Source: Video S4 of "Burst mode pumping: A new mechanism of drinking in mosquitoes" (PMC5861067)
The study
The authors film the inside of the head of live female Aedes mosquitoes (A. vexans and A. cinereus, wild-caught, pooled) with synchrotron x-rays while they drink, and model the fluid flow. Two muscular pumps lie in line in the head: the cibarial pump, nearer the proboscis, and the pharyngeal pump, leading to the esophagus.

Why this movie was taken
It compiles sequences used for measuring pump timing; the species in each is not stated. Mosquitoes were glued to a pin by the thorax, with the proboscis tip in a drop of 5% glucose plus iodine contrast agent. Images are x-ray projections in side (lateral) view, 33.25 keV; the iodine makes the food appear dark. Single panel, grayscale, with title card; the number under "(side view)" is probably the sequence number. Recorded at 30 frames per second; playback speed is not stated and many frames of the file are repeats. The printed date and clock belong to the recording. Field of view 1.3 x 1.0 mm (2.24 µm per pixel in the original).

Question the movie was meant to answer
How do the volume and timing of the two head pumps change during drinking in these sequences?

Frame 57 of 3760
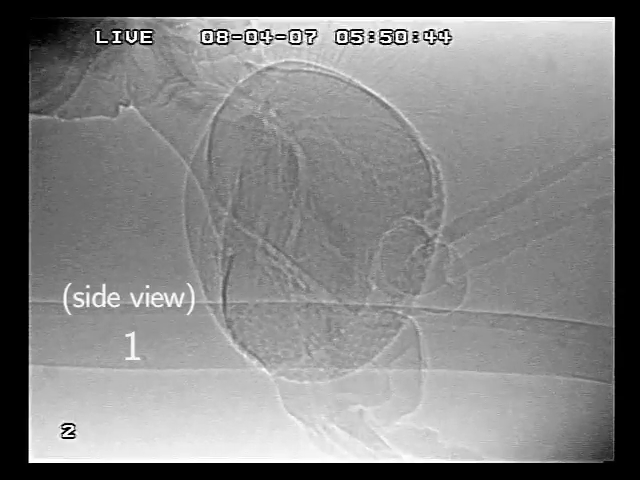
The mosquito drinks with two muscle-driven suction pumps in series inside her head. The proboscis food canal opens into the cibarial pump in the front, lower part of the head, which feeds the pharyngeal pump farther back; from there the esophagus runs through the neck. From insect anatomy generally, dilator muscles run from the head capsule to the stiff but flexible pump walls. Their contraction enlarges the chamber, lowering its pressure and drawing liquid in; when they relax, elastic recoil of the wall expels it. For flow to go one way, the two chambers must be coordinated, probably with valves that limit backflow. The sequences test that coordination: when each pump fills and empties, and how much it holds, with iodine in the sugar solution marking the lumen.

Here the head is seen from the side, joined to the thorax by the neck, with the antennal bases in front and the mouthparts leaving below. Neither pump shows a distinct dark bolus, so both chambers probably hold little or no labelled food. The fine lines inside the head are edges of cuticle, air-filled tracheae and perhaps muscle, sharpened by x-ray phase contrast. One frame cannot tell whether she has yet to drink, is pausing, or is between strokes.

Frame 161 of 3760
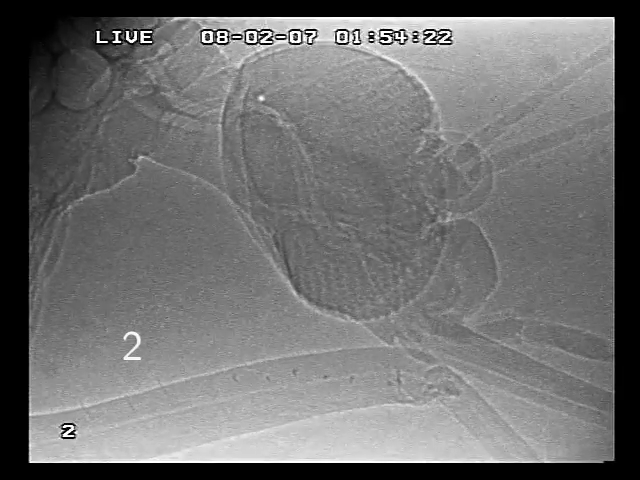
The mosquito in sequence 1 takes one large mouthful and swallows it within about half a second. At 05:50:45 labelled food darkens a band low in the front of the head, where the cibarial pump lies, and in the slowed replay the pharyngeal pump at the back begins to darken at the same time, within the roughly 0.1 s between views. Over about 0.2-0.3 s the pharyngeal chamber swells into a dark bolus roughly 0.18 mm long and 0.11 mm across, joined to the front pump by the dark band. Less than 0.1 s later the chamber is pale and the neck is dark, so the food has moved into the esophagus.

The pharyngeal dilators probably contracted strongly, drawing liquid through the open cibarial pump; wall recoil then drove it backward much faster than it was drawn in. A valve presumably limits backflow: other work describes a valve-like organ between the two pumps [PMC4604556]. The earlier low-contrast frame thus preceded this stroke.

Sequence 2, from another date, opens with neither pump obviously full, so its timing cannot yet be compared.

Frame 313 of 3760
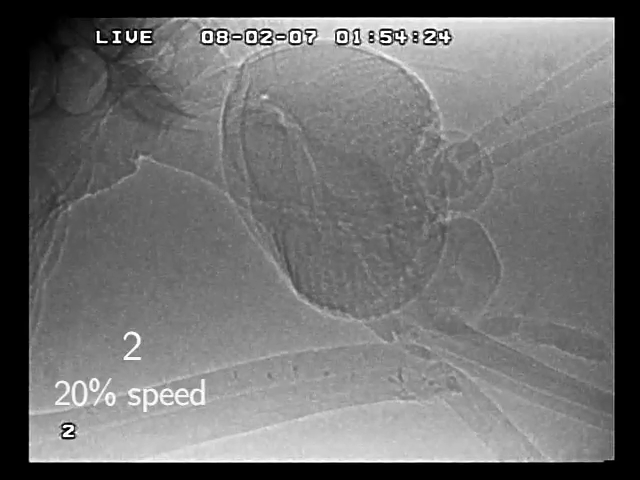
The second mosquito shows the two pumps filling in sequence and then swallows the load at 01:54:24. In the slowed replay a narrow dark streak appears first low in the front of the head, where the cibarial pump lies, about 0.1 s before the pharyngeal pump darkens. Both then hold labelled food together. The pharyngeal chamber reaches its fullest about 0.2-0.3 s after it began, roughly 0.2 mm long and 0.1 mm across. Within the next 0.1 s it is pale and a dark region tapers from the thorax toward the back of the head: the bolus now lies in the esophagus. The darkened neck at :25 and in the replay belongs to one swallow, not two.

The clypeal dilators probably contract first, and the pharyngeal dilators then pull liquid through the already open front chamber. Both chambers clear at nearly the same time, so the walls recoil together or the front pump empties into the rear one just before it expels. With the pharynx clear while food stays behind it, backflow appears limited, as expected if a valve or constriction closes.

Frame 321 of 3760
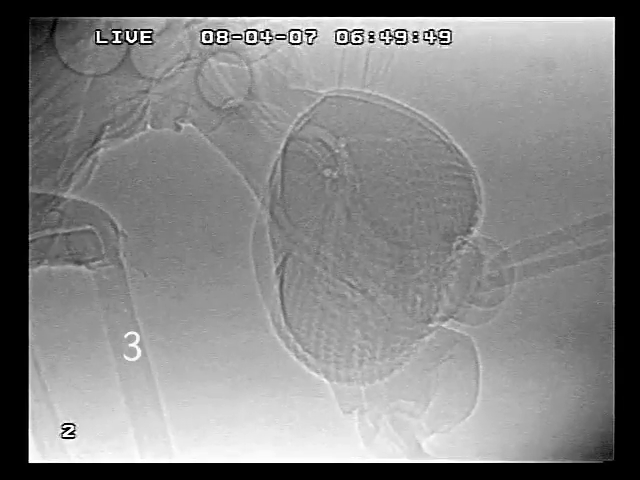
The third recording catches a mosquito, on a new date, before or between swallows, with both pumps probably collapsed or nearly empty. No dark bolus swells the pharyngeal pump at the back of the head, none lies low in front where the cibarial pump sits, and the neck lacks the dark tapering food seen after the second mosquito's swallow. That neck did not clear by pumping; the film has changed recordings, so nothing here shows how food moved onward.

With the dilator muscles relaxed, the stiff pump walls would rest close together, leaving too little iodine-labelled fluid to absorb x-rays visibly. The dotted rows over the head are probably facets of the compound eye, overlying the pumps in side view. The round, pale-centred outlines in the thorax and near the neck may be gas bubbles, perhaps in the foregut diverticula, though bubbles in the mounting glue are also possible. This single moment gives a low-contrast baseline for the next stroke, but no pump timing.

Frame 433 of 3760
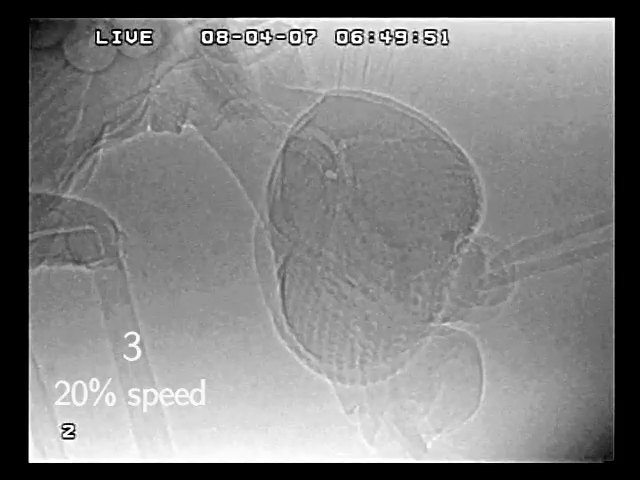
The third mosquito completes a swallow, with both pumps caught in sequence. In the slowed replay labelled food darkens the front of the head and the pharyngeal pump together, within 0.1 s, just before the clock turns to 06:49:51. The front, cibarial darkening holds for about 0.2 s and is already fading when the pharyngeal chamber reaches its fullest, roughly 0.2 mm long and 0.15 mm across, some 0.3 s after it began. A dark arm then still reaches forward from it. Less than 0.1 s later the chamber is pale and a dark patch lies in the neck, so filling takes several times longer than expulsion.

The pharyngeal dilators probably keep pulling the rear walls apart while the cibarial dilators relax, so the front pump drains into the rear one. Sudden wall recoil then drives the bolus into the esophagus. The replay repeats one swallow.

The round outline near the neck vanished before this bolus arrived, while those in the thorax shifted. That favours gas bubbles in the foregut over bubbles fixed in glue.

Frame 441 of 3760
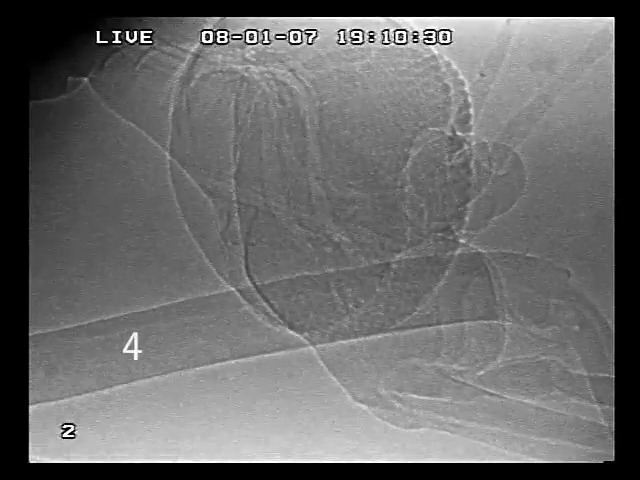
The fourth recording opens with the mosquito between swallows or not yet drinking. Neither the pharyngeal pump at the back of the head nor the cibarial pump low in front holds a distinct dark bolus, so both are probably near their resting volume, with dilators relaxed and walls recoiled. The film has switched to an earlier date, so the third mosquito's swallow is not followed any further down the foregut.

The head is framed more closely here, and faint parallel streaks show in the bulging clypeus above the mouthparts. In insects generally, cibarial dilators attach there, so these may be the muscle bundles that open the front pump. The fine strands fanning down from the top of the head could be tracheae or pharyngeal dilators. The broad grey band crossing the lower head continues beyond its outline, so it is probably a leg rather than labelled food. It may hide weak filling in the lower head.

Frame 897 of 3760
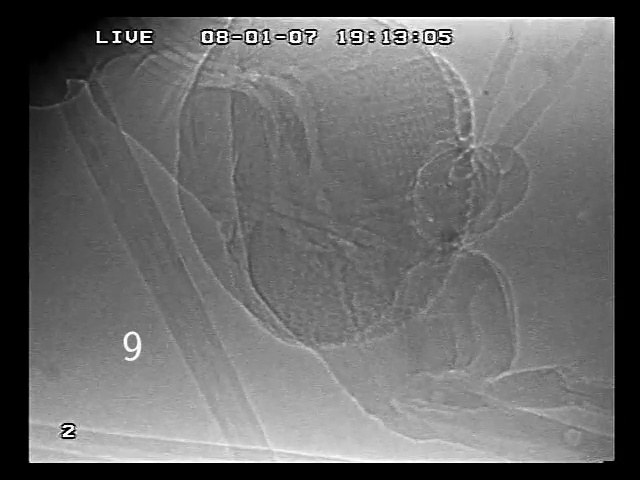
The mosquito makes a large pharyngeal stroke in every recording of this run, at 19:10:32, 10:52, 10:56, 11:27, 12:38 and 13:04 (recordings 4 to 9), probably all in one animal. Each time the back of the head darkens into a broad dome beneath the curved pale strands, then clears. In the slowed replays filling takes about 0.1-0.2 s and emptying 0.1 s or less, so ordinary-speed views mostly miss it. The pale strands, probably air-filled tracheae beside the pump, spread as it swells.

In recording 7 the front, cibarial region darkens before the pharynx is fullest. In recordings 4 and 5 the front darkening persists for about 0.1 s after the pharynx has emptied, and in recording 5 a faint second darkening follows at the back. The front pump probably keeps some liquid at expulsion and sends it on in a small second stroke.

The clip gaps cannot be read as swallowing intervals, because the authors selected the clips. The broad band across the lower head is gone by 19:12:38, which supports its being a leg, and the head jerks slightly during the strokes.

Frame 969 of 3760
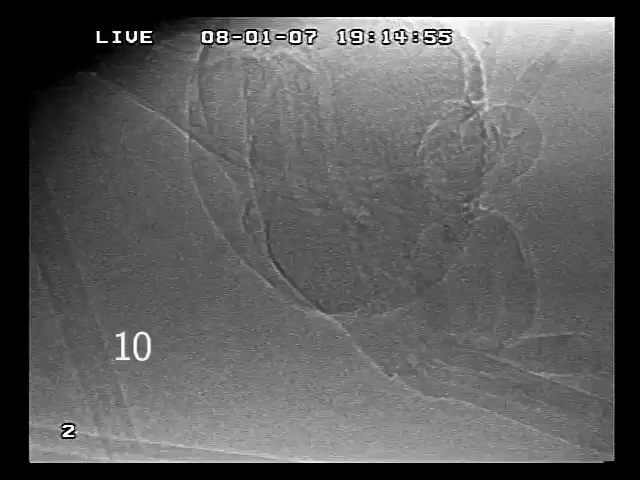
The mosquito makes one large stroke and probably a small follow-up in the slowed replay of recording 9. The front of the head behind the clypeus darkens first, as the cibarial pump takes in labelled food. About 0.1 s later the pharyngeal pump at the back fills into a broad dark dome, the same kind of bolus as in her earlier recordings. Within another 0.1 s the dome is pale, while the front pump is still dark. A fainter, oblique darkening then appears at the front edge of the pharynx about 0.2 s after the main peak, just as the front pump clears.

The cibarial dilators probably open before the pharyngeal ones, and the front chamber is not fully drained by the big expulsion. Its remainder then passes into the pharynx in a second, smaller stroke. The head shifts during the stroke, but movement alone would not produce a solid dark dome.

Recording 10 begins nearly two minutes later, probably in the same animal, with the head and leg repositioned. Neither pump holds a distinct bolus at its start.

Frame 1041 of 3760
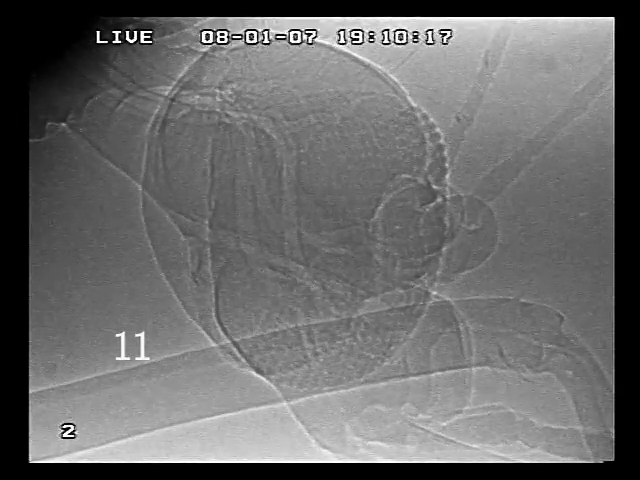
The mosquito swallows another large portion in recording 10, at 19:14:56. In the slowed replay the pharyngeal pump at the back of the head darkens into a broad dome within about 0.2 s, its curved pale borders spreading apart, and it is clear again 0.1-0.2 s later. The dilators probably pull the chamber open and wall recoil empties it, as in her earlier recordings. The neck lies near the edge of view, so the bolus is not followed into the esophagus. The head shifts at the same time, which hides when the cibarial pump filled.

Recording 11 steps back more than four minutes, to 19:10:17, probably in the same animal, so its different head and leg position is not a response to what came before. At its opening neither pump holds a distinct bolus. The oblique bars crossing the middle of the head are probably tentorial arms, the internal skeleton that braces the head against muscle pull, and the strands above are probably tracheae or pharyngeal dilators. The leg once more covers the lower head and could hide weak cibarial filling.

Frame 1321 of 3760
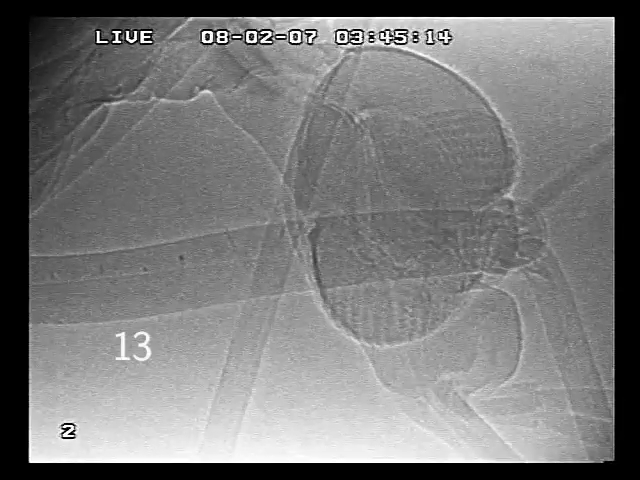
The mosquitoes in recordings 11 and 12 each complete a large stroke. In recording 11, at 19:10:18, the pharyngeal pump fills into a dark dome within about 0.2 s and is nearly clear 0.1 s later, while slight darkening remains in the front of the head.

Recording 12 shows the whole path. At 01:53:40 a dark, narrow band runs from the mouthpart base up behind the clypeus, where the cibarial pump lies, and over the next 0.2 s the pharyngeal pump at the back swells into a dark bolus roughly 0.19 mm long and 0.11 mm across, joined to the front band. Within 0.1 s of its fullest state both pumps have cleared and a dark mass lies in the front of the thorax, so the food has passed through the esophagus. The clypeal and pharyngeal dilators probably contract almost together, the front a little ahead, and wall recoil expels the load.

The slowed replay repeats the same event. Recording 13, nearly two hours later, opens with no distinct bolus, though a leg crosses the head and may hide weak filling.

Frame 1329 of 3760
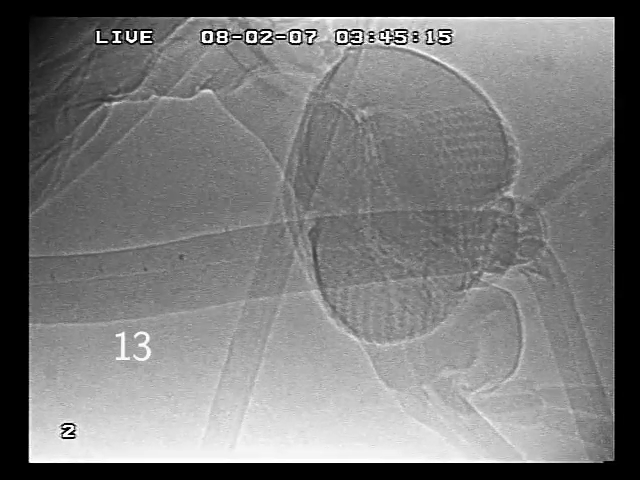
The mosquito shows no resolvable swallow over this roughly half-second step of recording 13. No bolus swells the pharyngeal pump, no dark lumen opens behind the clypeus, and the neck does not darken with labelled food, so both pumps are probably near resting volume at these moments. A stroke lasting a few tenths of a second could have come and gone between them.

The dark wedge along the back of the head is present in both views and follows a thin appendage that continues above and below the head, so it is probably overlap rather than food in the pharynx. Its outline changes slightly as appendage and head shift relative to each other.

The possible pharyngeal dilator strands in the upper head look less curved, and the eye facets are sharper. A small head movement or less motion blur could explain both, so muscle contraction is not shown. The broad leg still hides part of the head, where weak filling could be missed.

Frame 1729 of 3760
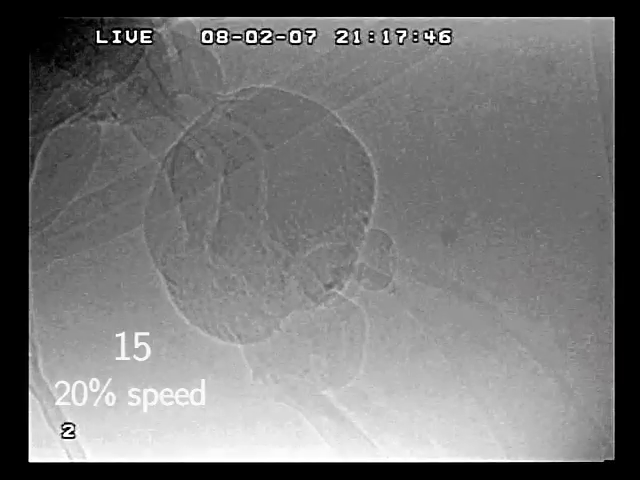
The mosquitoes in recordings 13 to 15 each make a full two-pump stroke. In recording 13, at 03:45:16, the front of the head darkens about 0.1 s before the pharyngeal pump, which fills and empties within about 0.3 s and leaves a dark patch behind the neck. The wedge at the back of the head stays put throughout, still favouring overlap.

In recording 14, nearly 13 hours later, a pale-edged channel runs from the clypeus to the back of the head at 17:01:37-39 and has gone by :40. Air probably filled the food path and was then cleared. About 2-3 s later, at :42-43, a small bolus fills the pharynx and streams into the neck while the pump is still partly dark.

Recording 15 fills most slowly. The cibarial region darkens first, then the pharynx swells over about 0.4 s between two pale curves, probably tracheae bordering it, that spread apart. It is clear within 0.1 s, with food in the neck. The dilators thus probably set the filling time, while recoil empties the chamber quickly whatever that time was.

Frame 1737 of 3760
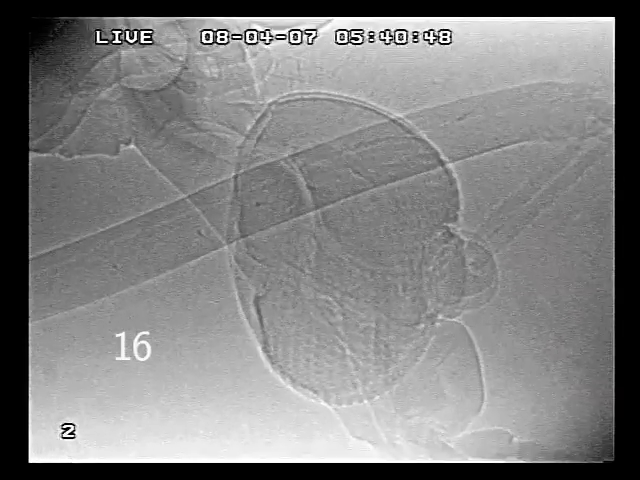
The mosquito in recording 16 is probably between strokes or not yet drinking, with both pumps near resting volume. The film has jumped ahead by more than a day, so nothing links this state to recording 15, and the different head position is no response to it. No labelled bolus swells the pharyngeal pump at the back of the head, no dark lumen runs behind the clypeus, and the neck shows no tapering tail of swallowed food.

The broad dark band over the upper head continues evenly beyond it on both sides, so it is probably a leg absorbing x-rays in addition to the head. It crosses part of the region where the pharynx would expand and could mask weak filling, though a large bolus should still show. The paired pale strand beneath it may be a trachea or the edge of a pharyngeal dilator. This gives a baseline, but no pump timing.

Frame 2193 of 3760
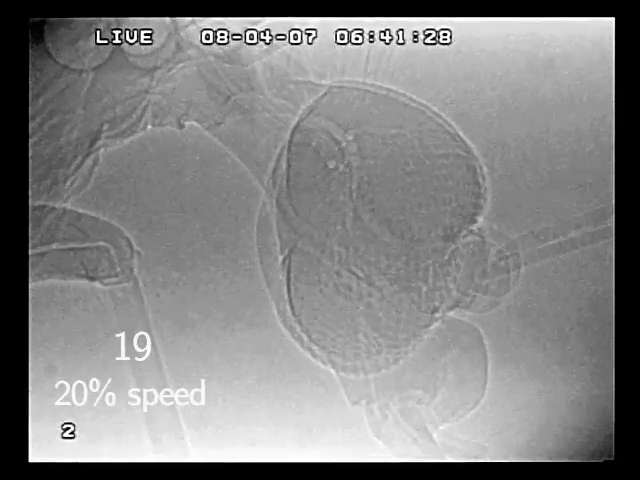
The mosquitoes in recordings 16 to 19 each make a pharyngeal stroke. In recording 16, at 05:40:49, the pump border behind the curved pale strand darkens as a thin crescent for about 0.2 s under the leg. In recording 17, at 05:41:05, the rounded area at the back of the head darkens over about 0.4 s, the front pump darkens later in the filling, and both clear within 0.2 s as food appears in the neck. This shows that the rounded area is, at least in part, the pharyngeal pump.

Recordings 18 and 19, about an hour later, repeat the pattern, with filling in about 0.2-0.3 s and the bolus leaving for the neck. In both, the front of the head darkens before the pharynx reaches its peak. The small pale spots by the strands keep their place while the pump beats beneath them, so they are probably tracheae rather than gas in the lumen.

In recording 19 the bubble-like outline nearest the neck slides back into the thorax and is gone about 0.3 s before the pharynx is fullest. Foregut gas is therefore moving before the new bolus arrives, and is not simply pushed by it.

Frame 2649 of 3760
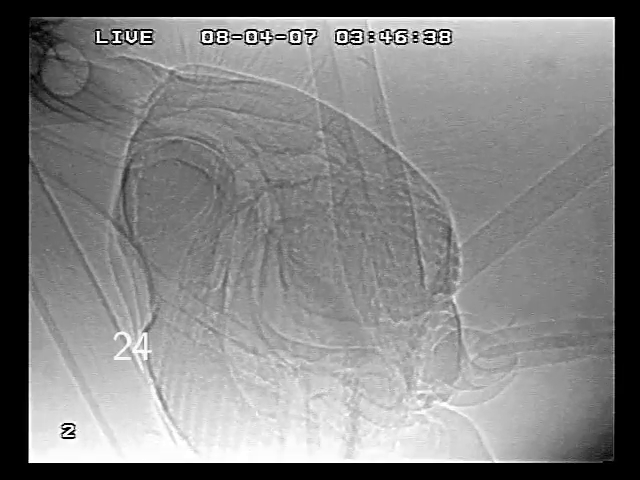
The mosquito keeps making large strokes in recordings 20 to 23. In recording 20, at 06:43:46, the pharyngeal pump stays dark for about 0.2-0.3 s, while the front of the head darkens with it. In recording 21, at 06:44:42, it fills in about 0.2 s and clears in 0.1 s. Recording 22 is the third mosquito's swallow shown again: date, clock, bubble positions and each stage of the stroke coincide, so it adds no new event.

A bubble-like outline near the neck at 06:44:41 slides back toward the thorax and is gone before the pharynx begins to fill, as in recording 19. Foregut gas thus shifts ahead of the stroke, perhaps because the foregut wall moves, and is not fixed in glue. The pale spot in the head stays almost in place, so a trachea seen end-on fits best.

Recording 23, about three hours earlier in a differently posed head, fills more slowly. At 03:46:36 a broad dark band opens behind the clypeus, and by :37 the rounded area at the back is dark too; then both fade and the label changes to 24 in the same continuous clip. Concentric arches around that area are probably tracheae or pump wall.

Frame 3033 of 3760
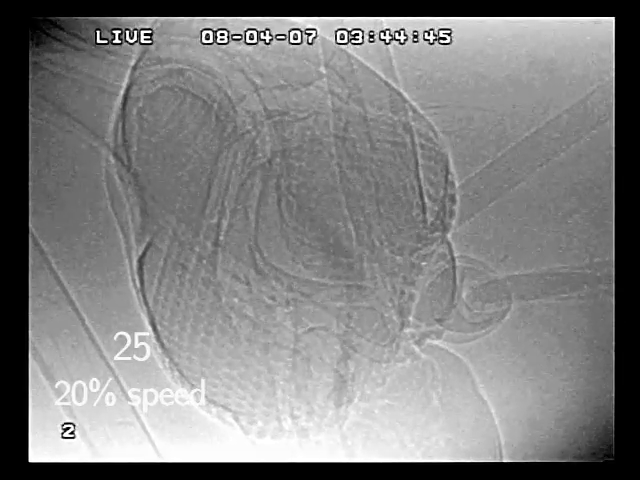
The mosquito makes two slow, large strokes, each followed by a small one. In the replay of recording 23 the cibarial pump darkens behind the clypeus early, then holds a steady level while the pharyngeal pump at the back keeps filling; the pharynx takes about 1 s to reach its peak at 03:46:37 and reaches half of it some 0.3 s after the front pump. It then empties in less than 0.1 s and the neck darkens. Recording 25 repeats this at 03:44:44-45, the pharynx filling for about 0.7 s with the front pump ahead.

The front pump is still dark after the rear one has emptied. About 0.2-0.3 s later a dark oblique fan spans the gap between the pumps and the front edge of the pharynx, and the front pump clears or fades with it. The leftover liquid has probably been drawn through in a second, smaller stroke, which the authors number 24 in the first clip.

The head tilts as the pumps fill, but the darkening exceeds what tilt alone would give. In recording 25 she had also jerked her head at :41-42, before the stroke.

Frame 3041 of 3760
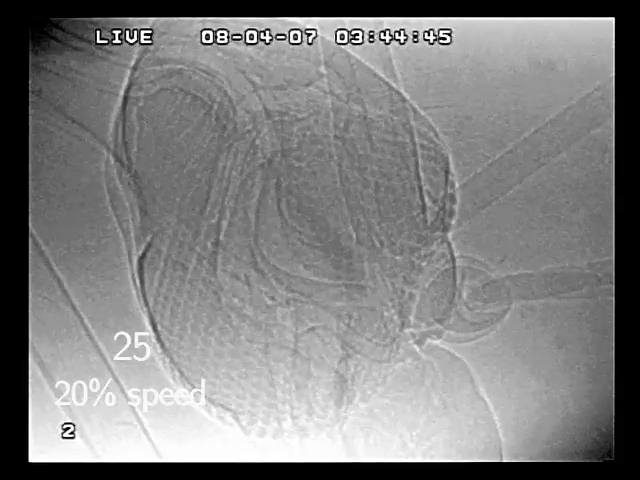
The mosquito completes no resolvable pump stroke over this step, which spans about 0.1 seconds of real time at the 20% speed. The cibarial pump probably stays near its cleared state: the short, narrow band behind the clypeus persists, perhaps slightly thinner, and does not widen or reconnect with the mouthpart base. That fits wall recoil having already expelled most of the labelled food, with its dilators still relaxed.

The rounded area at the back of the head, where the pharyngeal pump has just emptied, keeps nearly the same size. A pale rim separates it a little more clearly from the surrounding arches, and curved lines in the middle of the head are easier to see. A small further decrease in pharyngeal volume could do this, but the antenna and head shift slightly too, so movement or less blur explains it as well. No labelled bolus leaves the area toward the neck, so this is a pause after the double stroke.

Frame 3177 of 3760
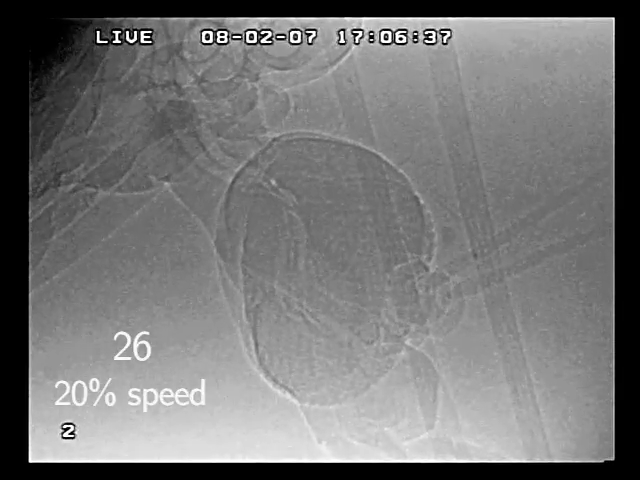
The mosquito in recording 26 completes a small swallow, with labelled food arriving in the foregut beside the neck within about 0.3 seconds. At 17:06:36 the front of the thorax holds no distinct dark bolus. Early in :37 the front of the head and the pharyngeal pump at the back darken faintly together, and the curved lines around the pump spread. About 0.1 s after the pump is darkest, a compact dark patch already lies where the neck meets the thorax while the pump is still partly dark. Within another 0.1 s the pump has cleared and the patch remains.

The pharyngeal dilators probably opened the chamber, and wall recoil then drove its contents through the esophagus. Because the pump and the foregut are dark at once, expulsion is caught under way rather than only before and after. The head stays almost still, so the darkening is food and not tilt. It is weak, about half that of recording 2, so this mouthful was probably smaller or partly air. The animal was recorded two days before recording 25, so nothing carries over.

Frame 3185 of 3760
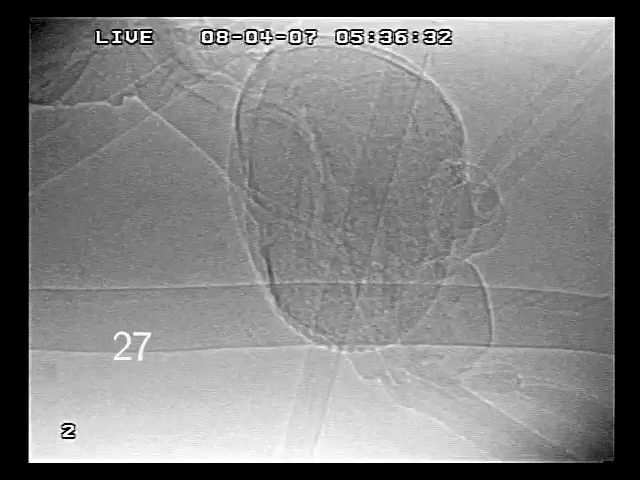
The mosquito in recording 27 is probably between strokes or not yet drinking, with both pumps holding too little labelled food to absorb x-rays visibly. The printed clock has jumped ahead by about a day and a half, so the compact patch of food beside the neck in recording 26 was not cleared by pumping; that swallow is simply not followed further.

At the back of the head, curved pale lines enclose the likely pharyngeal pump and its wall or dilator muscles, but no dark bolus fills that area, and the neck shows no food arriving behind it. From this single view, the spread of the lines cannot be read as an open or a collapsed chamber.

The bulging clypeus is sharply outlined, yet the region behind it, where the cibarial pump lies, shows no broad dark lumen. A wide, even band, probably a leg, crosses the lower head and clypeus and could mask weak cibarial filling. This gives a starting point for the next stroke, not timing.

